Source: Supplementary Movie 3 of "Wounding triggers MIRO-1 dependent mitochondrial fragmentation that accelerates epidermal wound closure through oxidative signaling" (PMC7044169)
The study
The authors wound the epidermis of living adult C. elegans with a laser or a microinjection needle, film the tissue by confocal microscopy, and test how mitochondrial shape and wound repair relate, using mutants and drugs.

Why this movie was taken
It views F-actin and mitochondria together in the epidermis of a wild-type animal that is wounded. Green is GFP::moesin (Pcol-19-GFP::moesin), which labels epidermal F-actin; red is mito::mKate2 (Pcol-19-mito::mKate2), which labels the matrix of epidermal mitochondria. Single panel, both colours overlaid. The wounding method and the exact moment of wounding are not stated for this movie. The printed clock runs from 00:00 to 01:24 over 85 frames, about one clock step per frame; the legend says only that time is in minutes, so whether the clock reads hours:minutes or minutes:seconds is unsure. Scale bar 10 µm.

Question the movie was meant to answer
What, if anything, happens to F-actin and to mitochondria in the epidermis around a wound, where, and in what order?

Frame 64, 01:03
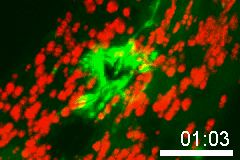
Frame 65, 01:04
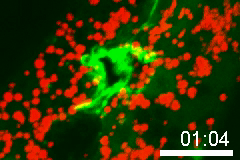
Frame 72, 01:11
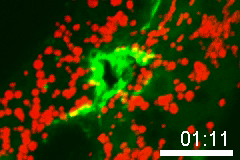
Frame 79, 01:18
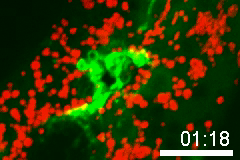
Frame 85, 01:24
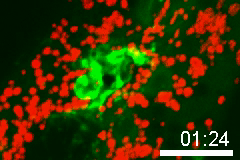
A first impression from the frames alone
A matrix-free pocket opens first, then acquires a thick actin shell. Seen: at 01:11 short files of mitochondria reach the collar here. By 01:16-01:18 that spot is a dark pocket (about 3.5 µm, as measured in the notes) with mitochondria at its edges. GFP::moesin outlines it faintly by 01:21 and coats it thickly at 01:24, with a brighter lump on one side. The order (void, then coat) differs from a ring simply spreading outward. Inference: a newly formed large vacuole, macropinosome-like compartment or membrane infolding recruits actin late in repair, possibly for membrane retrieval or compaction. A second local membrane breach that triggers its own actin ring is another possibility.

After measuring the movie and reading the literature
Cavity beside a healing wound gains actin coat
In one film of healing worm skin, a round hollow about 3 µm wide parts the mitochondria beside the wound and several frames later abruptly gains a thick actin coat; smaller actin-coated round compartments appear around this wound and two wounds in a second film.

The missing tests come first. There is no membrane marker, extracellular dye or z-stack, and the pre-wound frames may be one repeated image, so what the pocket is and why actin comes to it are untested.

What is seen is one pocket in one animal. As the actin collar narrows late in Movie 3, a short file of fragmented mitochondria beside it is parted between frames 74 and 78. Matrix signal at the centre falls from 74 at frame 73 to 0 at frame 78, and the nearest bright mitochondrion retreats from about 2 to 10 px. The pocket is about 3.3 µm wide. From frames 79-80 a faint GFP::moesin line outlines it; at frames 84-85 the rim jumps from 62 to 164 to 214 and an inner lump appears. The order, void then thick coat, therefore holds in 1 of 1 named pocket.

Some measurements go against a simple reading. Frame 83 is globally dim; frame 84 recovers 1.3-1.5-fold elsewhere against 2.6-fold at the rim. That step has the largest green change of the stretch and poorer alignment, so a plane shift may contribute. The thresholded area does not show growth, alignment before frame 76 is poor, and centre and rim brighten together. The further rise at frame 85, with collar and cytoplasm flat, supports a local change.

Other coats exist. In the same movie three small rings were measured; all three appear and fade within 4-5 frames, but only one fills and none clearly shows a void first. A fourth, unquantified, goes from ring to filled. A much larger lower-left void gains only a partial edge and may be tissue. In Movie 4, actin-coated compartments surround both wounds, wild type and fzo-1; one goes from dim ring to filled, another stays a ring throughout. Without a mitochondrial colour, Movie 4 repeats only the actin half.

I favour a vacuole-like compartment or collar infolding that swells and gains an actin coat (about 60%). A plane shift, tissue fold, second breach or damaged mitochondrion remain.

The source paper describes the collar and mitochondria; Supplementary Fig. 2, which shows this experiment, has a ring-like compartment in panel b that goes unmentioned. The nearest paper opened reports actin flashes on permeabilised phagosomes; acinar-cell vacuoles carry similar coats. Worm wound papers read in part describe endosome and Golgi recruitment. What is left as new is the worm wound setting and one case of the order: a new case of a known kind.

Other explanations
1. Focus, plane or brightness change at f84 as the main cause of the thick coat, about 12%. For: f83 is dim, largest frame difference and alignment drop at f83-84. Against: rim 2.6x vs 1.3-1.5x elsewhere, and the rim rises again at f85 while collar and cytoplasm stay flat.
2. Curved collar edge or neighbouring tissue entering the plane, about 15%. For: single plane; drift of a few pixels before f78; the large lower-left void may be tissue. Against: round outline present from f79-80, local parting of mitochondria.
3. Second local membrane breach with its own actin ring, about 7%. Against: interior stays cytoplasm-like (45-62) through f83 and then brightens. Not excluded without a dye.
4. Actin on a swollen or ruptured mitochondrion, about 6% for this pocket, since mitochondria move aside; more open (about 20%) for the small 1.4-1.6 µm rings, as a matrix-empty mitochondrion would look the same.

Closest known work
Nearest, opened: PMC2920849, macrophage phagosomes with Cryptococcus form transient, repeated Arp2/3-dependent actin cages ('flashes') after phagosome permeabilisation. Same: abrupt transient coats on a compartment. Differs: macrophages, pathogen cargo, no wound.
PMC6023832 (opened): endocytic vacuoles, giant ones over 2.5 µm, in pancreatic acinar cells carry complete, partial or asymmetric F-actin coats and can rupture. Similar size and look; different tissue and stimulus.
PMC7043892 (passages opened): worm epidermal wounds gather vesicles, RAB-5 and RAB-11 and form an actin ring; RAB-5 donuts are 0.3-0.8 µm. No micron-scale actin-coated compartment in the passages read.
PMC13762749 (passages): ESCRT-III, endosome and Golgi markers at such wounds; no match for F-actin or moesin.
PMC7855202, PMC10176212 (passages): review, Golgi delivery; none found.
Not opened, abstracts only: PMC12550048, PMC5932465, PMC5056443 (actin around mitochondria); PMC8590015 (macropinosomes). Xu and Chisholm 2011 and Meng 2020 were not read.
Left as new: actin coats on rounded compartments beside worm epidermal wounds, and one case of mitochondria parting before the coat.

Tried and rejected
Global brightness as sole cause of the f84 coat: unlikely from reference regions, though a plane shift there is not excluded. Bleaching: wrong direction. Drift: under 0.5 px for f80-85 by whole-frame correlation, a few pixels before f78. Thresholded void area: leaks, not used as evidence of growth. Matrix loss in place: less likely, since the file splits and moves. Automatic ring counting: many false positives near the collar, not used. The Movie 4 tracker jumped to a neighbour at f10-11 and f18-22, so the sequence rests on the images of a check. The Movie 4 montage in a check loaded a mitochondrial movie by mistake and was discarded. One script failed to import.

